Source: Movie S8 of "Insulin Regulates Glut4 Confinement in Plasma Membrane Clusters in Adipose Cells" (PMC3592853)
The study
The authors use TIRF and single-molecule (FPALM) imaging to follow the glucose transporter GLUT4 at the plasma membrane of isolated rat adipose cells, including its delivery by storage vesicles and its behaviour in the membrane, with and without insulin.

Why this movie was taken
It is one of the recordings made to follow vesicle cargo at single sites of exocytosis. Cells co-express HA-GLUT4-EOS and IRAP-pHluorin and were imaged about 24 h after transfection. Repeated wide-field 405 nm pulses first converted nearly all EOS to its red form; a 561 nm laser in TIRF mode then bleached the red EOS already at the plasma membrane. Red: activated HA-GLUT4-EOS. Green: IRAP-pHluorin, a pH-sensitive probe that brightens when the acidic vesicle lumen is neutralised, as when a fusion pore opens. Panels left to right: green, red, merge. The white circle marks the same followed site in each panel. Frames are 0.2 s apart, clock 0.0 to 34.2 s; scale bar 2 µm. Whether this cell received insulin is not stated.

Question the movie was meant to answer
How do the GLUT4 and IRAP signals at the circled site behave over time, and do they behave alike?

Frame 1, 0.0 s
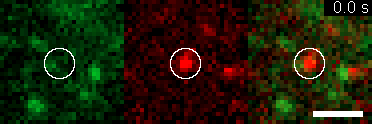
In a fat cell, GLUT4 and the aminopeptidase IRAP are held inside the cell in small storage vesicles. Insulin is known to speed the tethering, docking and fusion of these vesicles at the plasma membrane, which adds transporters to the surface and raises glucose uptake. After fusion, cargo can disperse by diffusion, stay clustered at the site, or be retrieved by endocytosis.

The two probes separate these steps. The EOS tag, probably on GLUT4's cytosolic tail, should report transporter near the membrane whether or not the vesicle has fused. IRAP-pHluorin, facing the acidic lumen, should brighten only when a pore opens. Because activated EOS at the surface was bleached beforehand, bright GLUT4 spots probably mark cargo newly arrived from inside the cell.

The circled site is shown with a compact, near diffraction-limited GLUT4 spot, while IRAP-pHluorin there barely exceeds background. This fits a vesicle lying within the TIRF field with its lumen still acidic, so probably tethered or docked but unfused; a vesicle carrying little IRAP would look similar. The GLUT4 image paired with this time is an exact repeat of one filed elsewhere in the recording, so it cannot prove that the vesicle was already here at 0.0 s. Nearby IRAP-pHluorin spots with little matching GLUT4 are probably older surface clusters whose EOS was bleached.

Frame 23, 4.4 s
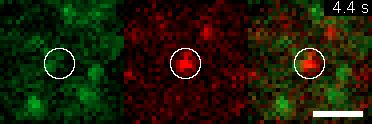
The vesicle at the circled site is held in place. From 1.4 to 4.4 s its GLUT4 spot stays compact and its centre moves by no more than about 0.05 µm, so it is not simply passing through. The GLUT4 images given for 0.0-1.2 s repeat images filed elsewhere in the recording and cannot lengthen that record. Because GLUT4 neither spreads nor clearly fades while IRAP-pHluorin stays close to background, the simplest reading is a tethered or docked vesicle whose pore is still closed. Tethering factors and the cortical cytoskeleton could hold it there, though neither is labelled. An already fused GLUT4 cluster poor in IRAP remains possible.

A weaker GLUT4 spot about 1.5 µm away also keeps its place over these 3 s without matching IRAP-pHluorin, so it is probably a second held, unfused vesicle. The brighter neighbouring IRAP-pHluorin spots largely persist, consistent with longer-lived surface clusters.

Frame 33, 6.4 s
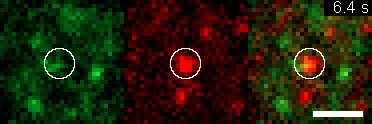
The vesicle at the circled site stays held at the membrane for another 2 s, most likely still unfused. Its GLUT4 neither spreads nor leaves: the spot dips at 5.4 s and is fullest at 6.4 s, a range that noise or small axial movements in the steep TIRF field could produce.

IRAP-pHluorin at the site is slightly above background at 6.4 s, a little off the GLUT4 centre. A pore beginning to open could neutralise the lumen and cause this, but the rise is about the size of the earlier flicker and weaker than the neighbouring surface clusters, so it is not yet evidence of fusion. Only a sustained or larger rise would support that.

A separate GLUT4 spot appears just below the site at 6.4 s, perhaps hinted at from 6.0 s, without matching IRAP-pHluorin. It is probably another unfused vesicle entering the TIRF field, which suggests that vesicles continue to reach the cell cortex here while the circled one stays put.

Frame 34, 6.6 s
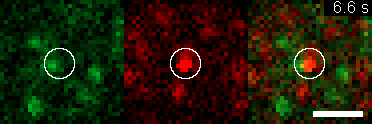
The circled vesicle remains held at the membrane with no clear sign of fusion: its GLUT4 is still compact, a little less full than 0.2 s ago but within its earlier flicker, and it does not spread.

IRAP-pHluorin at the site stays slightly raised for a second sampled frame and looks more compact. That makes pure noise somewhat less likely, and a narrow pore beginning to neutralise the lumen could explain it. However, the signal lies about 0.4 µm to one side of the GLUT4 centre, farther than expected within one small storage vesicle (typically 50–70 nm across), and is no brighter than neighbouring surface clusters. A separate IRAP cluster beside the vesicle, or imperfect channel alignment, could look the same. A fusion call still needs a sustained rise.

The GLUT4 spot just below persists, dimmer and displaced by roughly 0.3 µm toward the site, without matching IRAP-pHluorin. This supports a real, probably unfused vesicle that is less firmly held than the circled one.

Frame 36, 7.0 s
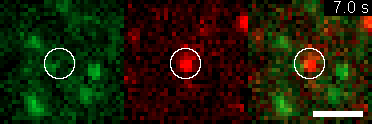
The circled vesicle is still held at the membrane, and the case for a pore having begun to open is now weaker. IRAP-pHluorin at the site becomes more diffuse at 6.8 s and by 7.0 s is back to a low level, still slightly above background and still about 0.4 µm to one side, while GLUT4 stays compact and is slightly fuller. A brief opening and reclosure is not excluded on speed alone, since reported acidification times for synaptic vesicles run from about half a second to many seconds (PMC4117485). But the rise was small and never centred on the GLUT4, and weak IRAP has been present on that side through earlier frames, so a faint, flickering IRAP cluster beside the vesicle is the simpler reading.

The vesicle just below is less firmly held. Its GLUT4 spot shifts by about one camera pixel by 6.8 s and is almost gone at 7.0 s, without an IRAP-pHluorin flash. It probably left the TIRF field unfused: GLUT4 diffusing in the membrane should still leave a broad patch after 0.2 s, though bleaching remains possible.

Another bright GLUT4 spot appears farther away at 6.8 s and shifts by about 0.2 µm by 7.0 s, also without clear matching IRAP-pHluorin. It is probably another unfused vesicle arriving, so vesicle traffic continues around the tethered one.

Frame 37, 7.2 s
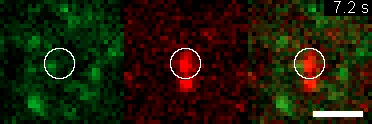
A vesicle has reappeared at the membrane about 0.8 µm below the circled site, where another had almost vanished at 7.0 s. Its GLUT4 spot is now bright and compact, without matching IRAP-pHluorin, so its lumen is probably still acidic. If it is the same vesicle, it moved briefly deeper and came back, which argues against the bleaching alternative; a new arrival at the same spot would look the same. Either way, this patch of cortex has been visited repeatedly without a detected fusion.

The circled vesicle stays held. Its GLUT4 looks slightly longer toward the newcomer and away from it, but not broader sideways. Overlapping blur could explain the side facing the newcomer, and small movement or noise the rest; spread after fusion should be more even. IRAP-pHluorin remains faint and off-centre, within its earlier flicker, so fusion is still not evident.

The distant GLUT4 spot is gone without a clear IRAP-pHluorin flash. That vesicle either left the TIRF field or moved beyond the imaged area, since it lay at its edge.

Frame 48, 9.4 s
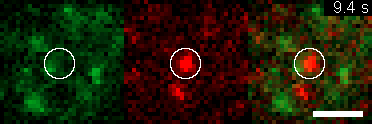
The circled vesicle remains held at the membrane, probably unfused. Its GLUT4 flickers, fullest at 8.0 s and smaller at 8.6 s, but is again compact and bright at 9.4 s. The elongation at 7.2 s has gone, as expected if the neighbour's overlapping blur or noise caused it; GLUT4 escaping into the membrane would not gather back this way.

The neighbouring vesicle is not firmly held. Its GLUT4 spot dims as it shifts from about 0.8 to 1.3 µm from the site by 8.0 s, is undetectable at 8.6 s, reappears at 8.8 s and is bright near that distance at 9.4 s, with no matching IRAP-pHluorin flash. One vesicle wandering through the cortex and changing depth in the TIRF field would explain this, though a new arrival could replace it.

Faint IRAP-pHluorin keeps recurring on the same side of the circled vesicle, about half a micrometre from the GLUT4 centre, without building up. A weak, stable IRAP cluster beside the vesicle fits this better than an opening pore.

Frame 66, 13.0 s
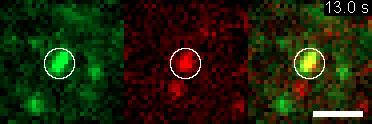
The circled vesicle has very probably fused: a pore opened between 12.8 and 13.0 s, neutralising its acidic lumen. IRAP-pHluorin stays faint through 12.8 s, then jumps within one 0.2 s frame to well above neighbouring surface clusters, while GLUT4 is little changed. An IRAP-rich cluster arriving by chance exactly here is much less likely. On the GLUT4 record that can be dated, from 1.4 s, the vesicle was held for at least 11.4 s before fusing, its centre staying within 0.1 µm, and the IRAP-poor, already fused alternative now looks wrong.

The flash lies within about a camera pixel of the GLUT4 centre, so channel misalignment does not explain the earlier off-centre IRAP signal; a separate cluster still fits that better. IRAP appears elongated, perhaps by early spread or overlap with that cluster. GLUT4 remains compact, so much of it has not yet dispersed: either the pore opened very recently or cargo is retained. Whether fusion is complete or transient remains open.

The neighbouring vesicle's GLUT4 dims at 10.0 s, then lingers about 1 µm away without an IRAP-pHluorin flash, so it is probably still unfused.

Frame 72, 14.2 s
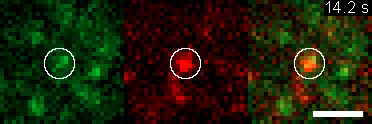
After the pore opened, the two cargo signals part: most IRAP-pHluorin is lost from the circled site while GLUT4 stays. IRAP-pHluorin holds at the display maximum through 13.6 s, falls at 13.8-14.0 s and by 14.2 s has lost about two thirds or more of the flash. What remains is still several times the pre-fusion level and as bright as neighbouring surface clusters. GLUT4 is still compact and bright, so the pore opened without releasing most of this GLUT4 into the surrounding membrane.

The loss looks at least partly like dispersal. At 13.6-13.8 s IRAP-pHluorin rises in the membrane 0.5-1 µm around the site, above any frame before the flash, and this faint halo is gone by 14.2 s. Reclosure and reacidification would dim IRAP-pHluorin without such a halo; their speed alone does not exclude them, since synaptic vesicles can acidify in about a second or less (PMC4117485). The weak IRAP that lay to one side before fusion is lost too, and the remainder now overlaps the GLUT4 spot. That remainder suggests that some IRAP stayed with GLUT4 in a neutral environment.

The neighbouring vesicle's GLUT4 fades between 13.4 and 13.8 s and returns by 14.0 s without an IRAP-pHluorin flash, again consistent with unfused movement in depth.

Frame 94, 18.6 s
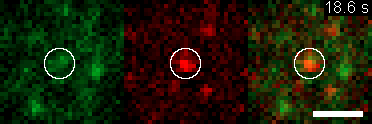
GLUT4 stays concentrated where the vesicle fused, 5.6 s after the pore was first seen open, and some IRAP stays with it. The GLUT4 spot is smaller at 15.0 s but full again by 15.2 s and still compact at 18.6 s, on average within about 6% of its level before fusion. Freely diffusing membrane protein, at a typical 0.1 µm²/s or so, would have spread over a micrometre or more by now, so this GLUT4 is confined.

IRAP-pHluorin has not returned to its pre-fusion level. It fades only slowly and remains several times brighter than before 13.0 s, within about 0.2 µm of the GLUT4 centre, whereas the side where weak IRAP recurred before fusion is now nearly empty. A vesicle that resealed and fully reacidified should be dark again, so this lasting signal favours a surface cluster, held by unlabelled partners, that keeps GLUT4 and a minority of the IRAP. A resealed vesicle that has not fully reacidified, or surface IRAP gathered just above it, could look similar.

The neighbouring vesicle's GLUT4 keeps shifting, fading and returning, brightest at 17.0-18.2 s about 1.2 µm away, and another spot appears about 1.4 µm away by 18.6 s. Neither shows an IRAP-pHluorin flash, so both are probably unfused vesicles. The weaker GLUT4 spot 1.5 µm away on the opposite side still holds its place.

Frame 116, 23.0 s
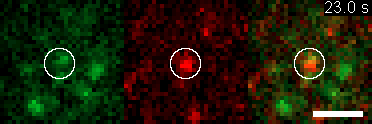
GLUT4 remains confined where the vesicle fused, now 10 s after the pore was first seen open, but less of it is detected. From about 20.0 s the spot averages roughly a quarter below its level before fusion, in both its core and its rim, while its centre stays within 0.1 µm and no GLUT4 builds up around it. Bleaching of EOS, slow escape of single transporters too thinly spread to see, or a small move inward could each explain this. There is no sign of retrieval deep into the cell, although an endocytosed vesicle lingering at the membrane would look the same.

IRAP-pHluorin fades slowly but stays above its pre-fusion level, overlapping the GLUT4 rather than lying on the side where it recurred before fusion. There is no second flash, so no renewed pore opening is detected.

The neighbouring vesicle's weak GLUT4 signal wanders about 0.8–1.4 µm from the site and is faint by 23.0 s. The other spot seen at 18.6 s is gone by 19.0 s, but GLUT4 reappears 1.3–1.7 µm from the site between 19.2 and 22.0 s, with no clear IRAP-pHluorin flash. This coming and going fits vesicle movement better than bleaching. The GLUT4 spot on the opposite side persists without dimming, so bleaching is not equally visible everywhere.

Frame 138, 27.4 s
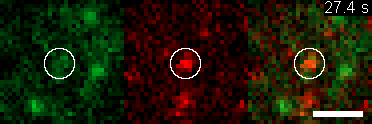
GLUT4 is still confined where the vesicle fused, 14.4 s after the pore was first seen open. Its spot remains weak on average until about 25.6 s, with low points at 23.8 and 24.4 s, then recovers and is fullest at 26.2-26.4 s, close to its level before fusion, before easing again by 27.4 s. This recovery in place argues against escape or permanent bleaching as the whole cause of the weakening. EOS blinking, noise or small axial movement could explain the dip; movement would suit a resealed vesicle or a curved membrane patch, but cannot be singled out.

The remaining IRAP-pHluorin at the site is slightly raised at 24.2-24.8 s, partly alongside a brighter background, then weaker again. This is far smaller than the flash and too brief to show another pore opening.

About 2 µm below, other GLUT4 fades, returns, forms a broad patch at 26.6 s and is a compact spot about 1.6 µm away by 27.4 s, without a clear IRAP-pHluorin flash. This regathering suggests one or more mobile, probably unfused vesicles rather than spread after fusion.

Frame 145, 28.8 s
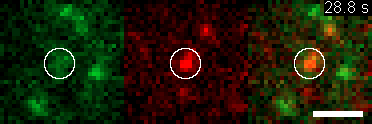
GLUT4 is still confined where the vesicle fused, 15.8 s after the pore was first seen open. The spot is full at 27.8 and 28.2 s, lower at 28.0 and 28.4-28.6 s, and full and compact again at 28.8 s. These recoveries in place support reversible flicker rather than loss. IRAP-pHluorin stays low and steady, still above its pre-fusion level, so no new pore opening is detected.

The GLUT4 spot below the site breaks up and dims by 27.8 s, returns as a patch about 1.1 µm away at 28.0 s, then stays faint, without a matching IRAP-pHluorin flash. One mobile, unfused vesicle or several could do this.

The long-held GLUT4 spot about 1.5 µm away on the opposite side brightens from 27.4 to 28.6 s without leaving its place, so its vesicle has probably moved closer to the membrane or been joined by another. IRAP-pHluorin lies along its flank at 28.8 s, but IRAP signal was already shifting in this area, so one frame does not show fusion.

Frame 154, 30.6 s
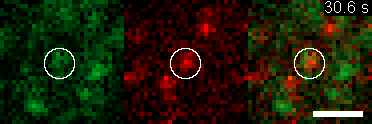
GLUT4 is still confined where the vesicle fused, 17.6 s after the pore was first seen open. Its spot weakens at 29.2 and again at 29.6-29.8 s, recovers each time, is full at 30.4 s and drops again at 30.6 s. That last drop is only one frame old and resembles earlier reversible dips, so it is not yet evidence of retrieval or dispersal. IRAP-pHluorin stays low, with no second pore opening detected.

A GLUT4 patch about 1 µm away is diffuse at 30.4 s and brighter at 30.6 s. It is already present while the circled GLUT4 is full, so it is probably another unfused vesicle nearing the membrane rather than cargo escaping from the site; no IRAP-pHluorin flash accompanies it.

The vesicle on the opposite side is now clearly brighter than earlier in the recording and still holds its place, so it is probably tethered too. The IRAP-pHluorin along its flank at 28.8 s flickers at background-like levels rather than building up, which weakens the case for fusion there.

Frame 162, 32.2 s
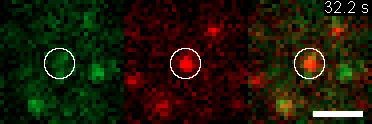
GLUT4 is still confined where the vesicle fused, 19.2 s after the pore was first seen open. The drop at 30.6 s proves reversible: the spot is full by 31.2 s, dips again at 32.0 s and is compact and bright at 32.2 s, so neither retrieval nor dispersal had begun. IRAP-pHluorin stays low, with no second pore opening.

The vesicle about 1 µm away fades after 30.6 s and is gone by 32.0 s without an IRAP-pHluorin flash, probably another unfused visitor. A broader GLUT4 patch then appears about 2 µm away, over a long-lived IRAP cluster. Because IRAP was already there and does not brighten, their overlap probably reflects a vesicle nearing that patch of membrane, not fusion.

The opposite vesicle dims at 32.0-32.2 s and has shifted by about 0.2 µm after many seconds in one place, so its tether allows some play, or a second vesicle contributes to the spot.

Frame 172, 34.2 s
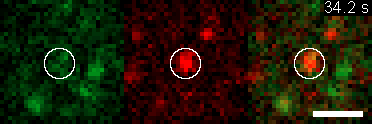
The recording ends with GLUT4 still confined where the vesicle fused, 21.2 s after the pore was first seen open. The spot is somewhat weaker through 33.0 s, then full and compact at 34.2 s, and its centre has stayed within 0.1 µm throughout, so neither dispersal nor retrieval deep into the cell is evident. Its average is still about a sixth below the level before fusion. IRAP-pHluorin over the site is faint and more diffuse but still above its pre-fusion level, with no second pore opening.

At this site the two signals therefore behave differently: most IRAP-pHluorin is gone about a second after the flash begins and the rest fades slowly, while most GLUT4 persists before and after. The simplest reading is that most IRAP dispersed while GLUT4, with a little IRAP, stayed as a surface cluster. A resealed vesicle only partly reacidified is not excluded; a test of whether the remaining GLUT4 is open to external pH would help to decide.

Around it, the opposite vesicle returns to its usual place by 32.8 s, so it is still held there. The GLUT4 over the distant IRAP cluster mostly fades while IRAP remains, probably an unfused visitor. The GLUT4 image at 33.6 s is an exact repeat of the first one, so the extra spot it shows cannot be dated.

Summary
Fat cells store GLUT4 and IRAP in small vesicles whose fusion adds transporter to the surface. At the circled site, GLUT4 was near the membrane from at least 1.4 s, held within 0.1 µm, while IRAP-pHluorin stayed near background, so a vesicle was probably held there, unfused, for at least 11.4 s. (The GLUT4 images for 0.0-1.2 s exactly repeat others in the recording and cannot be dated.) IRAP-pHluorin jumped between 12.8 and 13.0 s, very probably because a pore opened and neutralised the lumen. It stayed at the display maximum through 13.6 s, spread a faint halo at 13.6-13.8 s and had lost about two thirds or more by 14.2 s; a remainder overlapping GLUT4 faded slowly but stayed above the pre-fusion level. GLUT4 did not follow: its spot flickered, averaged about a quarter lower at 20-25.6 s and partly recovered, and was still compact at 34.2 s, 21.2 s after the pore was first seen open. No second flash was detected. Most IRAP probably dispersed while GLUT4, with a little IRAP, stayed as a surface cluster; incomplete reacidification after resealing is not excluded. Nearby, other GLUT4 spots came, shifted and left without clear IRAP-pHluorin flashes, probably as unfused vesicles.

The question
The two signals do not behave alike. GLUT4 stays concentrated throughout, whereas IRAP-pHluorin is near background before 13.0 s, flashes from 13.0 to about 14.0 s, and then leaves a weak signal that fades over the next 20 s. The movie answers this clearly for the signals but only partly for the proteins. IRAP-pHluorin dims if IRAP leaves or if the lumen reacidifies, whereas EOS should report GLUT4 in either case. The brief halo, and the lasting signal where a reacidified vesicle should be dark, favour dispersal of most IRAP with retention of GLUT4. In fat cells without insulin, fusion with GLUT4 retained at the site is reported to be the main mode, and insulin mostly increases fusion with release (PMC10600063). This is one site in a cell of unstated insulin status, so it does not show how common the behaviour is.

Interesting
1. GLUT4 hardly changed when the pore opened. Besides retention or resealing, several vesicles may have shared one unresolved spot, with only one fusing. The persistence is certain, its cause is not; the later weakening could be bleaching or slow escape. Brief external acid pulses would dim surface GLUT4 carrying a lumenal pHluorin; super-resolution imaging could count the structures.

2. Weak IRAP-pHluorin lay about half a micrometre to one side before fusion and was lost with the flash, while the IRAP left afterwards overlapped the GLUT4. The side signal may have been a small surface cluster that merged or dispersed when the vesicle fused, perhaps marking a preferred fusion site. That the signal moved is fairly sure, but its meaning is a guess. Mapping many fusions against pre-existing clusters, with randomised positions as controls, would test this.

3. The circled vesicle was held before it fused, while some neighbours wandered without fusing. Another GLUT4 spot 1.5 µm away held its place for most of the recording without a flash, so stable tethering may prepare vesicles for fusion but does not ensure it. The difference in mobility is fairly sure; the link to fusion is a guess from one event. Comparing dwell times and fusion rates with and without insulin, or after depleting tethering factors, would test it.

